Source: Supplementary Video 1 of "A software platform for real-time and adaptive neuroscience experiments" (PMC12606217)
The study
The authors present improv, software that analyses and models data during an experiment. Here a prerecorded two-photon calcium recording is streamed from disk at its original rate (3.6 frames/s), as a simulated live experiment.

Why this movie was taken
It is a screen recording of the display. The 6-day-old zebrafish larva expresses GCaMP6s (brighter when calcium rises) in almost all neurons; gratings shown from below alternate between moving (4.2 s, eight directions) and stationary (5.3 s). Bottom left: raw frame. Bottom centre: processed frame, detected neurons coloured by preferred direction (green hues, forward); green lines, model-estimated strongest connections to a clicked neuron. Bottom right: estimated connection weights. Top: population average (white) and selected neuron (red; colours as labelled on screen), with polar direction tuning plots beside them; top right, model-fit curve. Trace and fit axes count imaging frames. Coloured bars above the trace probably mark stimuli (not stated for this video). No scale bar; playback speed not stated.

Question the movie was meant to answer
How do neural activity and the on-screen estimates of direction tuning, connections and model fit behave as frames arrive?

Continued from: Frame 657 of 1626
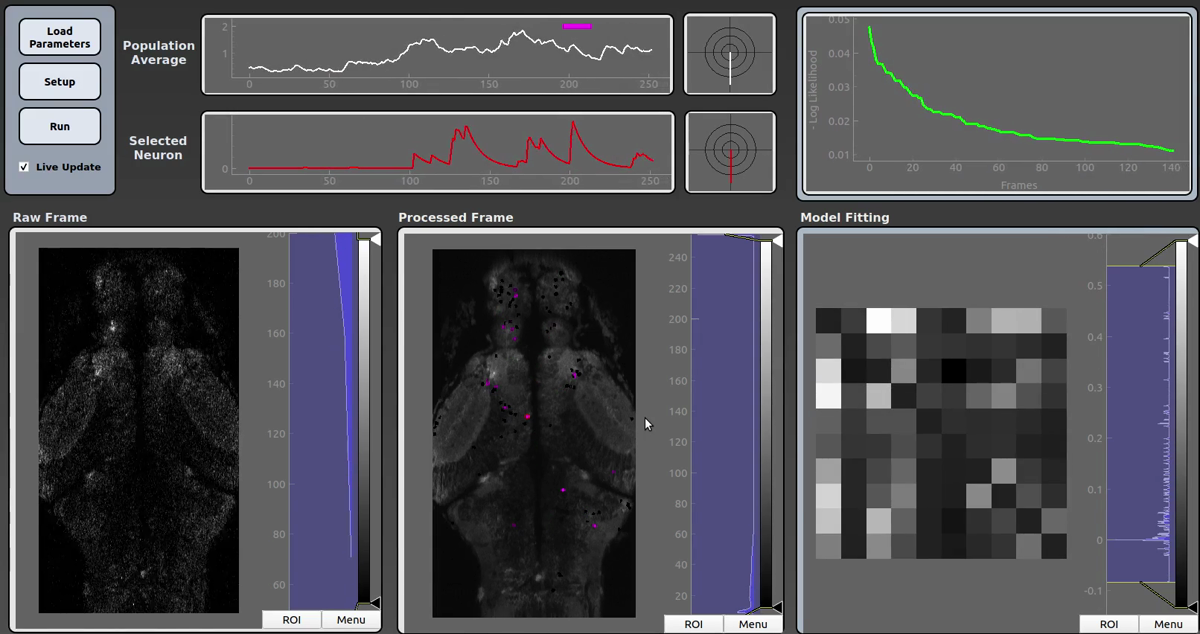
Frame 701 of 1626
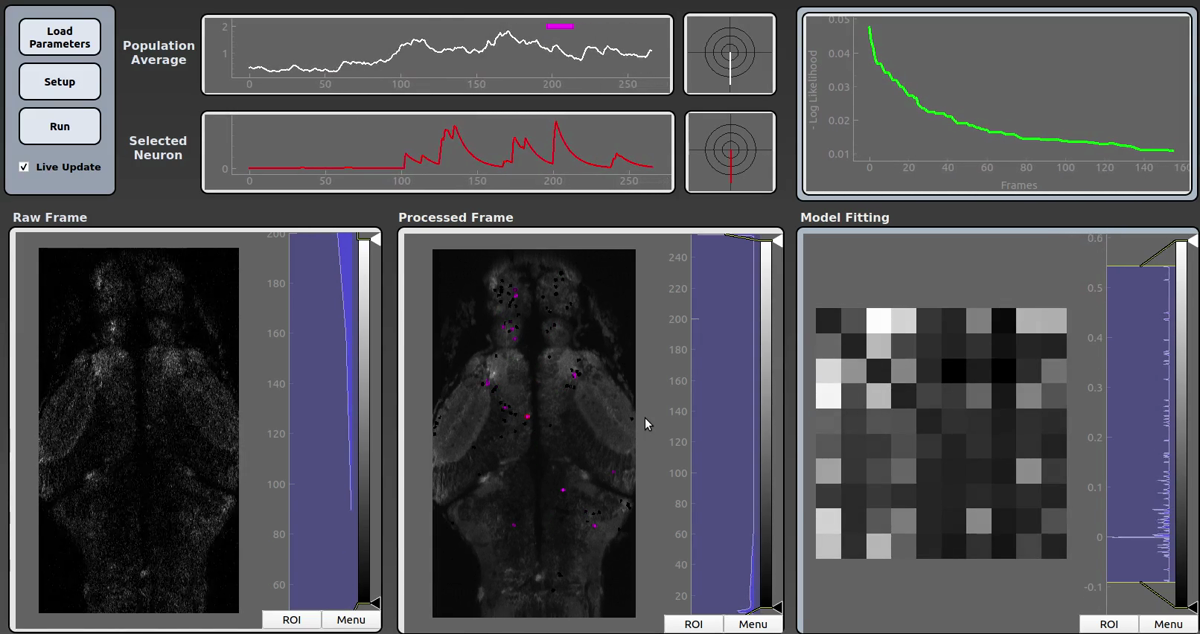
The midline neuron falls quiet again while the rest of the brain does not. After its single small burst near imaging frame 244, its calcium decays smoothly to near baseline over about 20 frames (6 s), as expected from GCaMP6s clearance without new spiking. The population average dips to about 0.8, then recovers to about 1.1 in the last few frames, so other cells are probably firing. The possible habenular site stays bright, dimming only slightly and remaining about half again above its earlier level, so firing there is probably sustained over several seconds rather than one brief burst.

The entire motion period expected from the stated timing has now passed with no new bar. Late marking therefore looks less likely, leaving spontaneous firing or an unmarked stimulus as explanations for the midline burst.

The grid refreshes once, then holds. A newcomer has negative weights, down to about -0.09, in one direction only. This could reflect inhibition, but also cells active at different times. The hub's strongest pairings persist, and model error levels off near 0.011.

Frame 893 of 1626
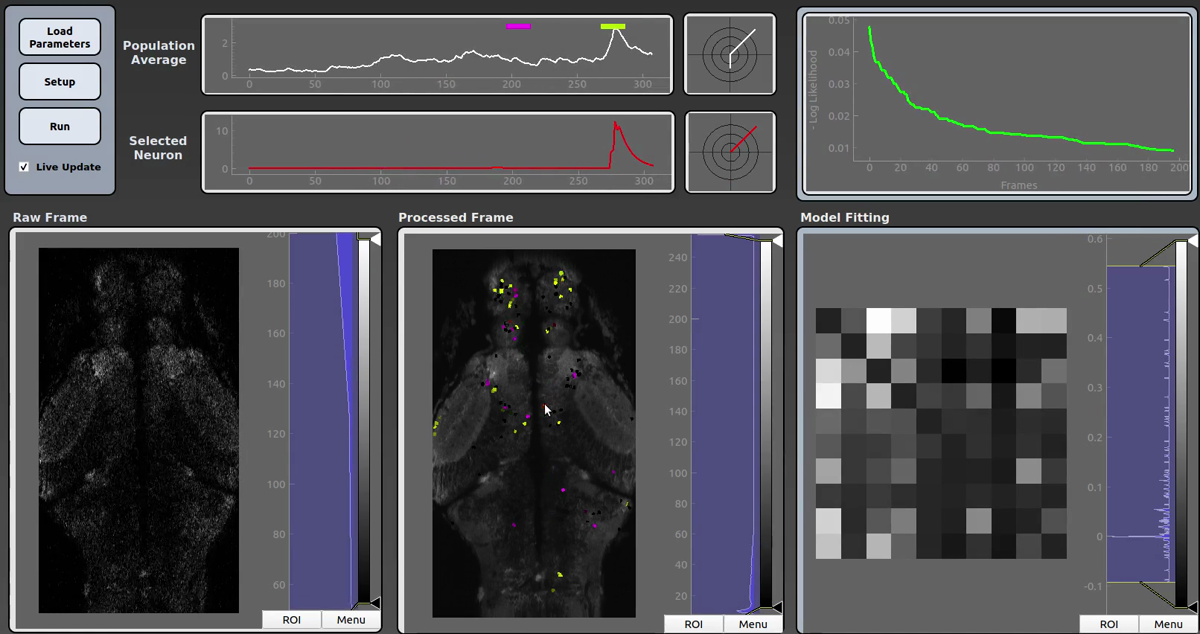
The brain now gives its clearest response to marked motion. Within about 12 imaging frames (3 s) of the second bar's onset near frame 268, average calcium climbs from about 1.1 to 2.8, then falls before motion ends, suggesting a transient or adapting response. Forebrain cells take this direction's colour first on one side, then in both lobes, alongside cells near the tecta, along the midline and in the hindbrain. Such spread may include arousal or swimming signals, and one trial cannot exclude a spontaneous burst.

The midline neuron stays near baseline throughout. A newly selected cell across the midline, previously almost silent, rises sharply about 2 s into the motion and then decays; its spoke is forward-diagonal, provisionally suggesting selectivity. Its estimated links reach forebrain and hindbrain cells, probably reflecting this shared event. The grid does not refresh, while model error falls to about 0.009.

The gap between bars spans roughly two stimulus cycles, so an unmarked stimulus near the earlier midline burst now looks more likely.

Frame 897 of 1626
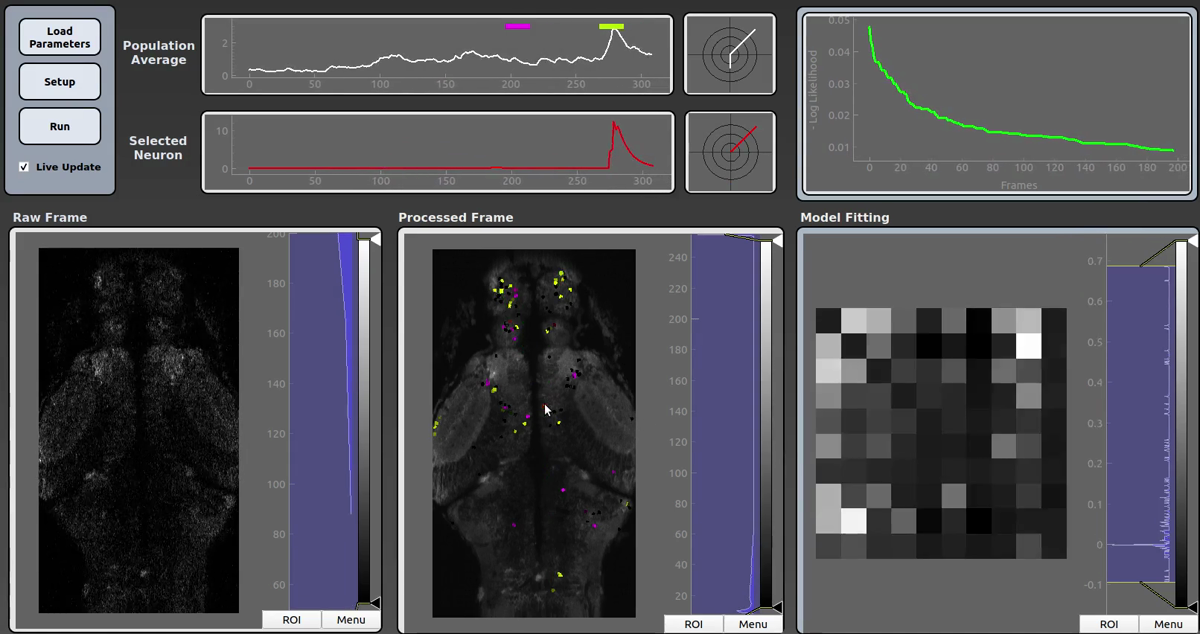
The response to the second motion is finishing decaying in the selected neuron. Its calcium is almost back to baseline after a single transient, as expected from GCaMP6s clearance without renewed firing. The population average holds near 1.3, so other cells are still active or decaying more slowly. With less than a second of new data, no tuning change is visible.

The informative change is the grid's first refresh since the large response. The hub keeps its two leading partners, at close to their former weights (about 0.53 and 0.44), while the cell strongly linked to one of them apparently returns, near 0.69. The one-way negative weights also persist, their neurons shifted one place as others leave. If this refresh includes the motion-evoked data, the group's statistical relations survived a brain-wide surge, which supports stable co-activity. Shared input remains sufficient to explain the positive pairings. Model error stays near 0.009.

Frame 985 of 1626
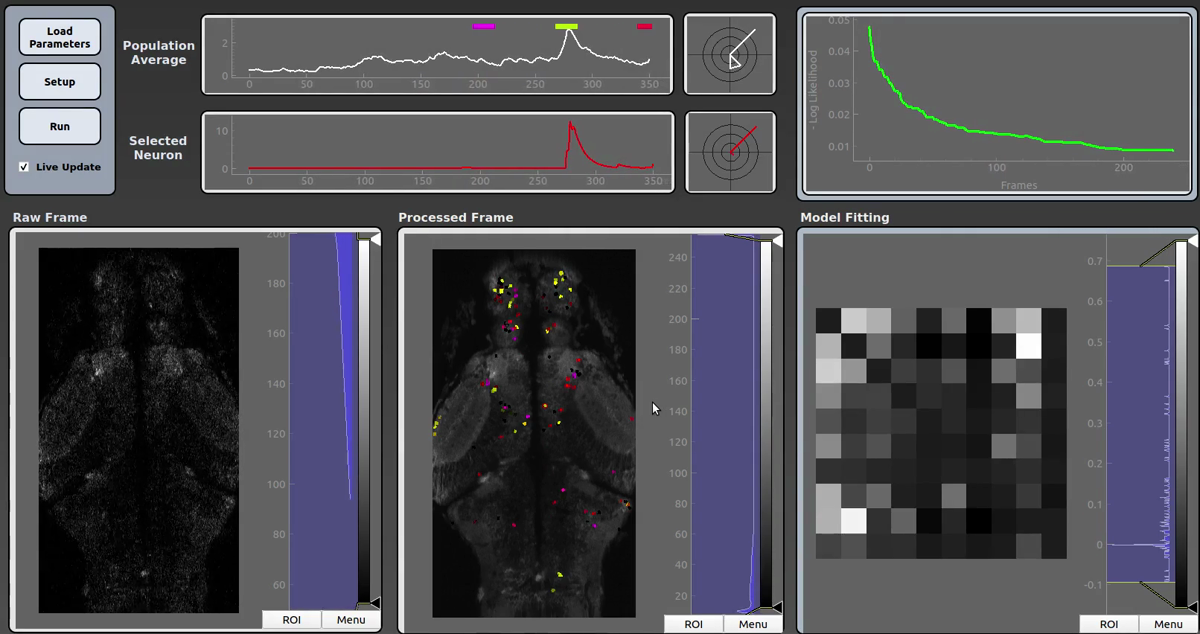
The third marked motion has begun, and the brain's early response is small. Over about 30 imaging frames (8 s), the population average drifts from about 1.3 to 0.7. The bar then starts near frame 339, and the average recovers only to about 1.0 within 3 s, well below the second stimulus's surge.

Most of the tuning change comes before this bar. Near imaging frames 310–320, about 20–30 frames (6–8 s) earlier, cells just behind the forebrain, beside the front of the tectum on one side and in the hindbrain take the backward-diagonal colour that the third bar shares. Those beside the tectum are also brightest in the raw image around then, and not in the first seconds of the marked motion. A motion was due at that time, about one cycle after the second bar, so one was probably shown and credited without being marked. Some of these cells had the first direction's colour, so those preferences were provisional. Most forebrain cells keep the second. After the bar starts, a few more cells join and the population plot gains a short backward-diagonal spoke. The selected neuron barely stirs, supporting its forward-diagonal preference. The grid is unchanged, and model error flattens near 0.0085.

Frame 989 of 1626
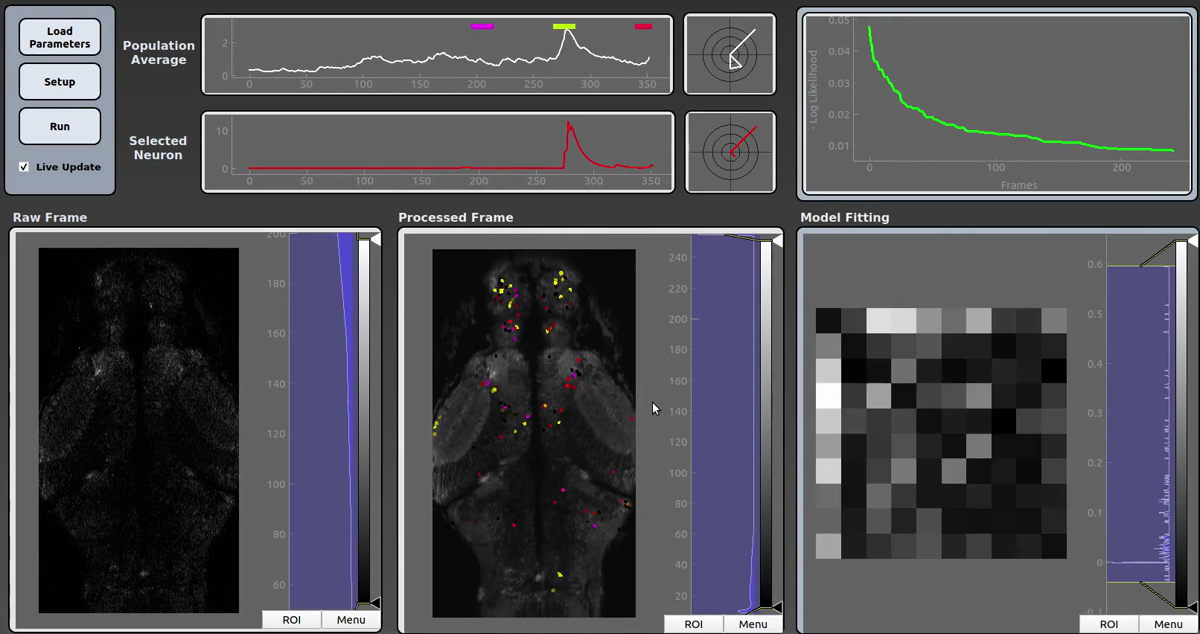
The third motion still evokes only a modest response: average calcium edges up to about 1.1 as the marked period nears its end, and the selected neuron stays near baseline. With about a second or less of new data, the tuning is unchanged.

The grid's refresh is the main change, with most of the displayed cells apparently replaced. One neuron now links in both directions with at least six others, at roughly 0.2 to 0.6, while most other pairs are weak. Several pairs are stronger one way than the other, but slow GCaMP6s cannot show who drives whom. A cell whose activity follows shared visual, arousal or motor drive would look like such a hub without wiring them all together.

The earlier pair near 0.69 is no longer displayed, so the stable co-active group is less certain than I suggested. However, a different set appeared briefly before, and model error stays near 0.0085, so changed selection is likelier than sudden rewiring.

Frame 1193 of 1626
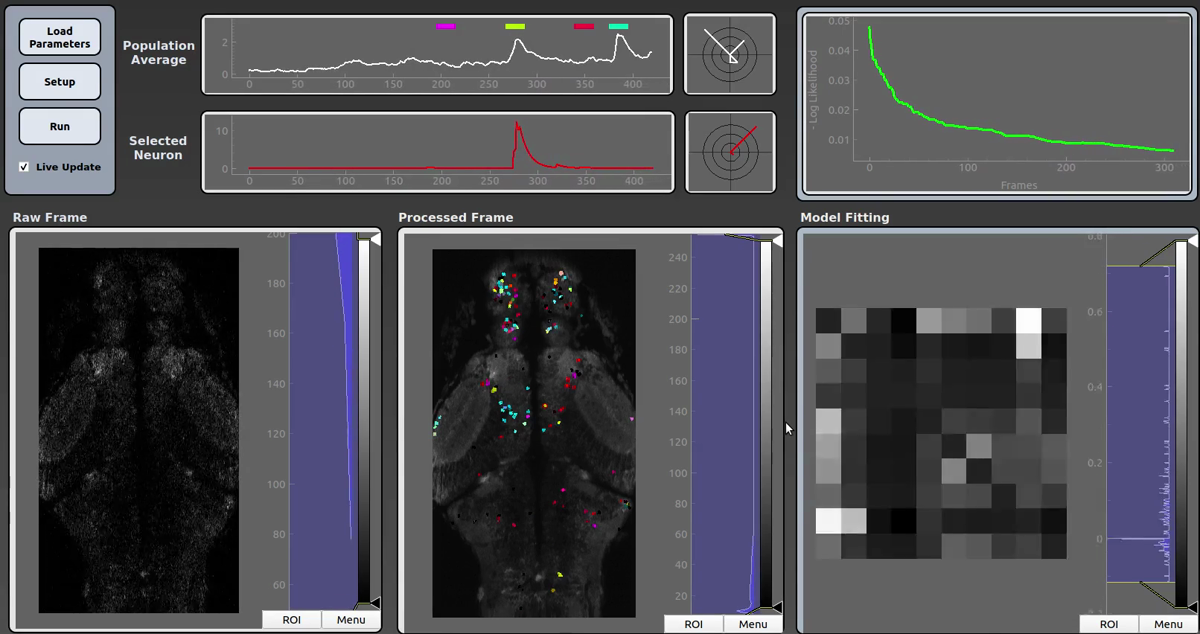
The fourth marked motion evokes another large, transient response: average calcium rises from about 1 to 2.5 within roughly 10 imaging frames (3 s), then falls to about 0.9. The population gains a long spoke along the opposite forward diagonal, while the selected neuron stays silent, further supporting its narrower preference. The new preference appears in many forebrain cells on both sides, some previously assigned to the second direction, so broad visual, arousal or motor drive remains possible. Along the medial midbrain, however, the newly coloured cells cluster on one side, whose raw calcium briefly rises by about 45% relative to the other. The second motion had favoured the opposite side, as expected if direction-selective input is lateralised.

This bar starts one cycle after the third, so motions do not strictly alternate between marked and unmarked. In the next expected slot the average rises again to about 1.4, and hindbrain cells take the backward-diagonal colour without a bar, again suggesting an unmarked motion.

One displayed neuron is briefly located: it sits beside the front of the tectum, with estimated links to the same region across the midline, nearby medial midbrain, forebrain and hindbrain, fitting drive shared across the motion pathway. The grid's broadly connected neuron persists through refreshes, while a partner paired at about 0.7 comes and goes. Model error falls to about 0.0065.

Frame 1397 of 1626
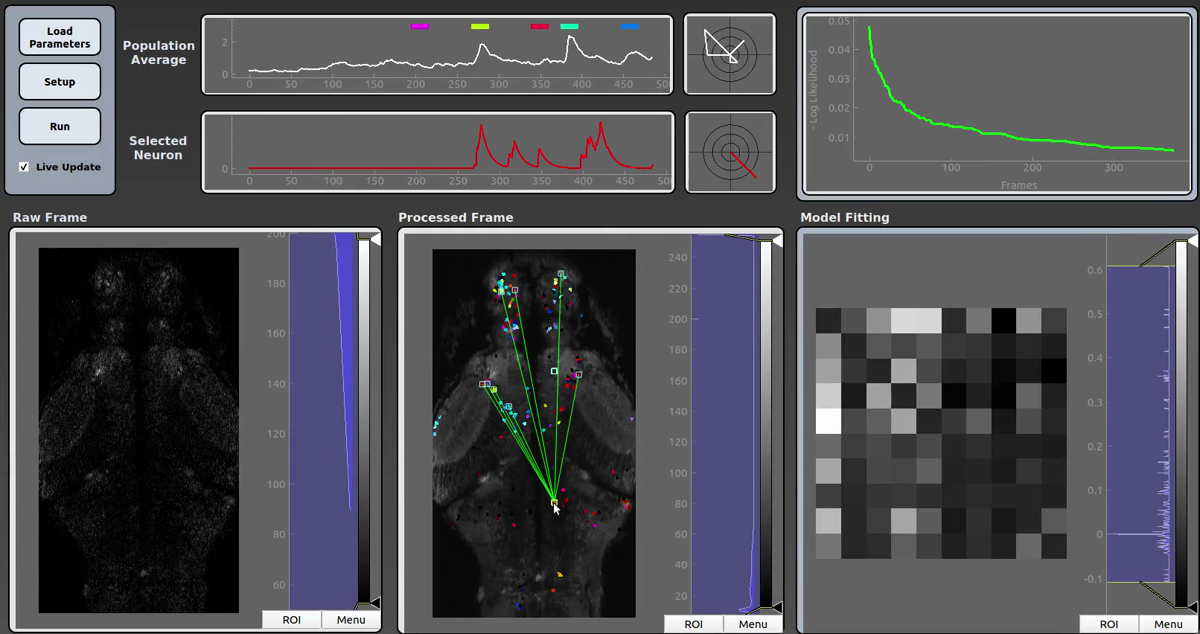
The fifth marked motion evokes only a modest response. Average calcium climbs from about 0.7 to 1.5, then falls. The population gains a sideways spoke beside its longest, forward-diagonal one. Medial midbrain cells clustered on one side, which took the fourth direction's colour, shift toward this neighbouring one, and that side's raw calcium rises by roughly 30% relative to the other. They probably tolerate a range of directions toward one side, strengthening the case for lateralised motion input. The raw image shows this rise about 30 imaging frames (8 s) before the traces reach it, so the analysis is probably trailing the incoming frames.

A newly selected hindbrain cell near the midline behaves differently. It fires around the second and third motions and between them, then most strongly after the fourth ends, peaking near imaging frame 420, but decays through the fifth. Its bursts near 317 and 420 fall where the cycle predicts unmarked motions, although the later one begins near 397, before that slot, so swimming-related drive may also contribute. Its spoke is backward-diagonal despite its larger transient during the second motion, so I would not trust it yet. Its estimated links reach the forebrain and both sides of the midbrain, mostly the active cluster, consistent with shared drive.

The pair near 0.7 leaves the grid, but a broadly connected neuron remains, and model error eases to about 0.0055.

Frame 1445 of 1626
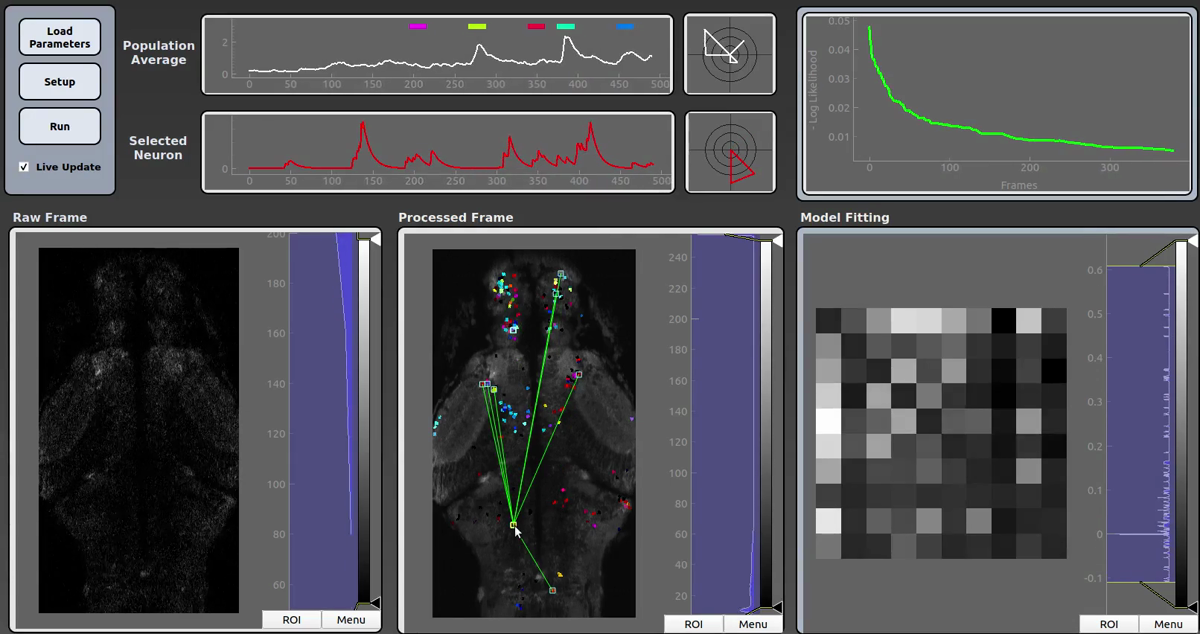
A second hindbrain neuron, across the midline from the last one, is now being followed, and the two are only partly in step. Both have transients near imaging frame 317 and again around 410–420, outside marked motions, and both are nearly quiet through the fifth. The new cell, however, has one of its largest bursts near frame 137, when the other was silent, and lacks its transient at the second motion. The shared bursts, and the one near 137, peak where the repeating cycle predicts motions that carry no bar, so shared visual drive is likely; the last begins about 15 frames (4 s) before its slot, so swimming-related drive may add to it, but behaviour is not shown. The cell's tuning spokes point backward and backward-diagonal. Its responses to the marked motions in those directions are small, so the preference remains provisional.

Its estimated links reach several of the same sites as the other cell's, including the cluster beside the front of the tectum, supporting common drive over private wiring. In the grid, newcomers pair at about 0.5 with the broadly connected neuron, whose strongest links persist. The population average rises slightly, from about 0.9 to 1.1, as another motion falls due near frame 484, and model error barely changes.

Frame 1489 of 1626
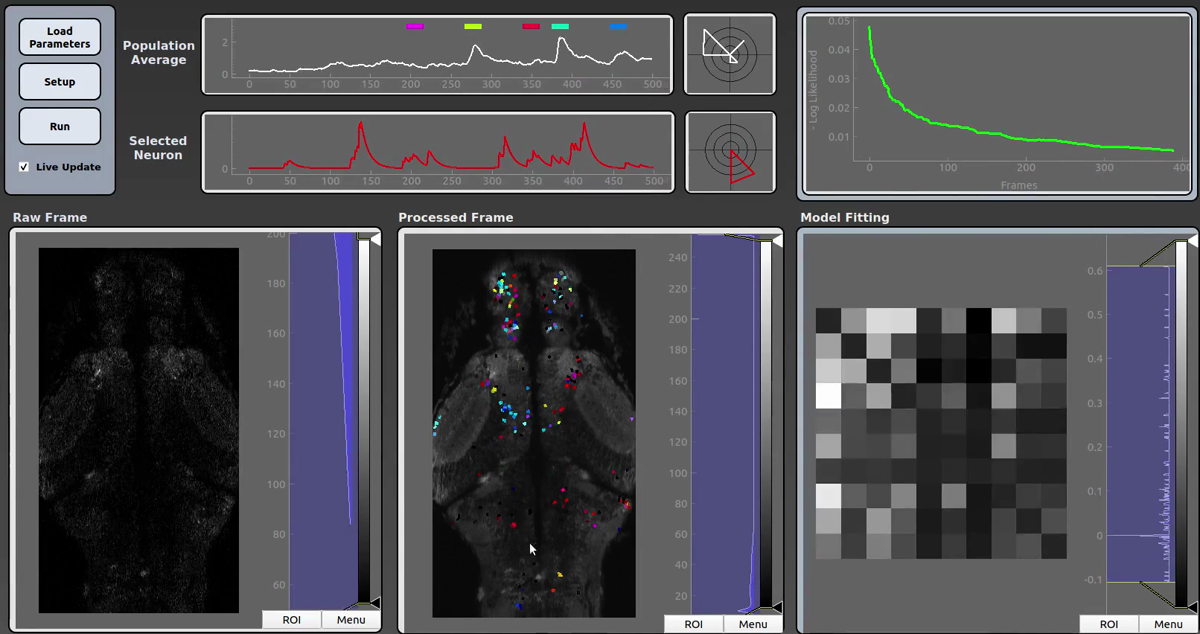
The brain stays in a quiet, steady state between large responses. Over about 10 imaging frames (3 s), average calcium holds near 1, and the selected hindbrain neuron makes only a small bump close to baseline, so its tuning spokes do not change. By the repeating schedule, another motion was due from about frame 484 to 502. No bar marks it and the average rose only slightly at its start, so if it was shown, it drove few of these cells. A few cerebellar and hindbrain sites look brighter in the raw image, one hindbrain site steadily over several seconds, perhaps local firing too sparse to lift the average.

In the grid, the broadly connected neuron keeps strong two-way links, up to about 0.6. A newcomer briefly has the most negative weight yet, about -0.2, in one direction only, then leaves the display. Inhibition or simply out-of-step activity could produce this. The drawn links disappear with the selection, not because coupling ended. Model error holds near 0.005, so the fit has nearly levelled off.

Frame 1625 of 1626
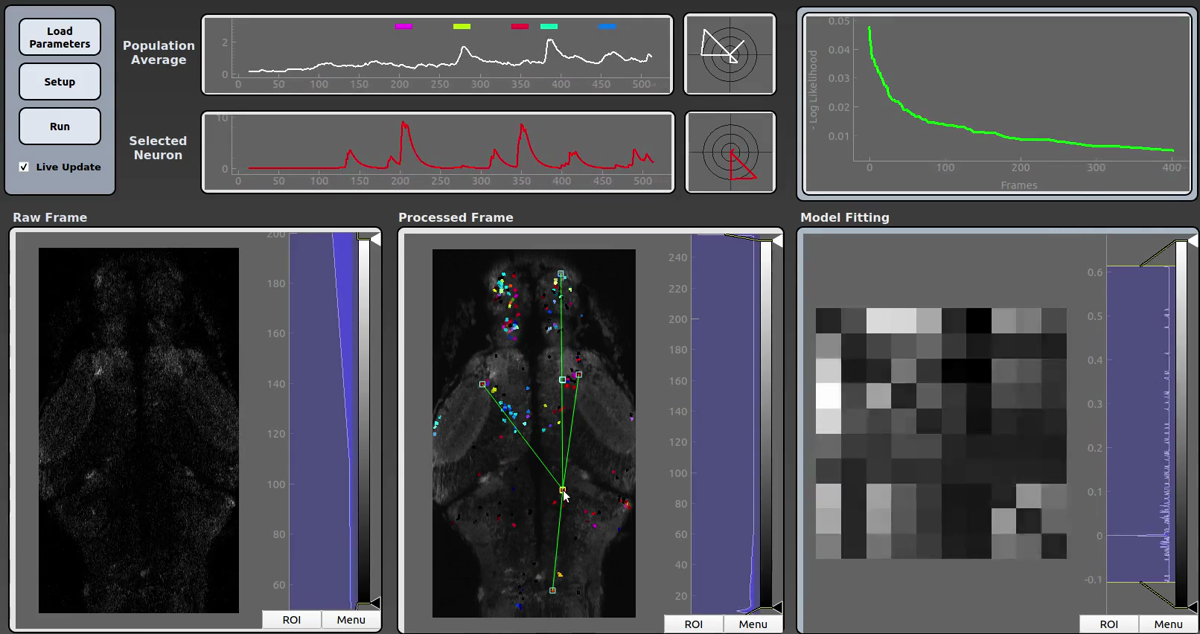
Two more hindbrain neurons are followed, and the last gives the best match yet between firing and tuning. A caudal cell has a forward-diagonal spoke from a modest transient at the second motion, but its largest burst, near imaging frame 65, preceded any marked stimulus. The final cell, near the midline in the front hindbrain, has its two largest transients during the first and third motions and stays low through the second. Its backward and backward-diagonal spokes therefore rest on large responses, probably to neighbouring directions. It also bursts around frames 133, 315, 410 and 490. These four fall in or close to slots where the cycle predicts unmarked motions, so such motions probably contribute, although a smaller burst near 187 does not fit and non-visual drive remains possible.

The population rises only slightly, to about 1.2, as this cell fires late. Both cells' estimated links reach the forebrain and the front of the midbrain, fitting shared drive.

Displayed partners keep changing around the broadly connected neuron, and model error stays near 0.005. With five marked motions, each marked only once, both tuning and coupling remain provisional.

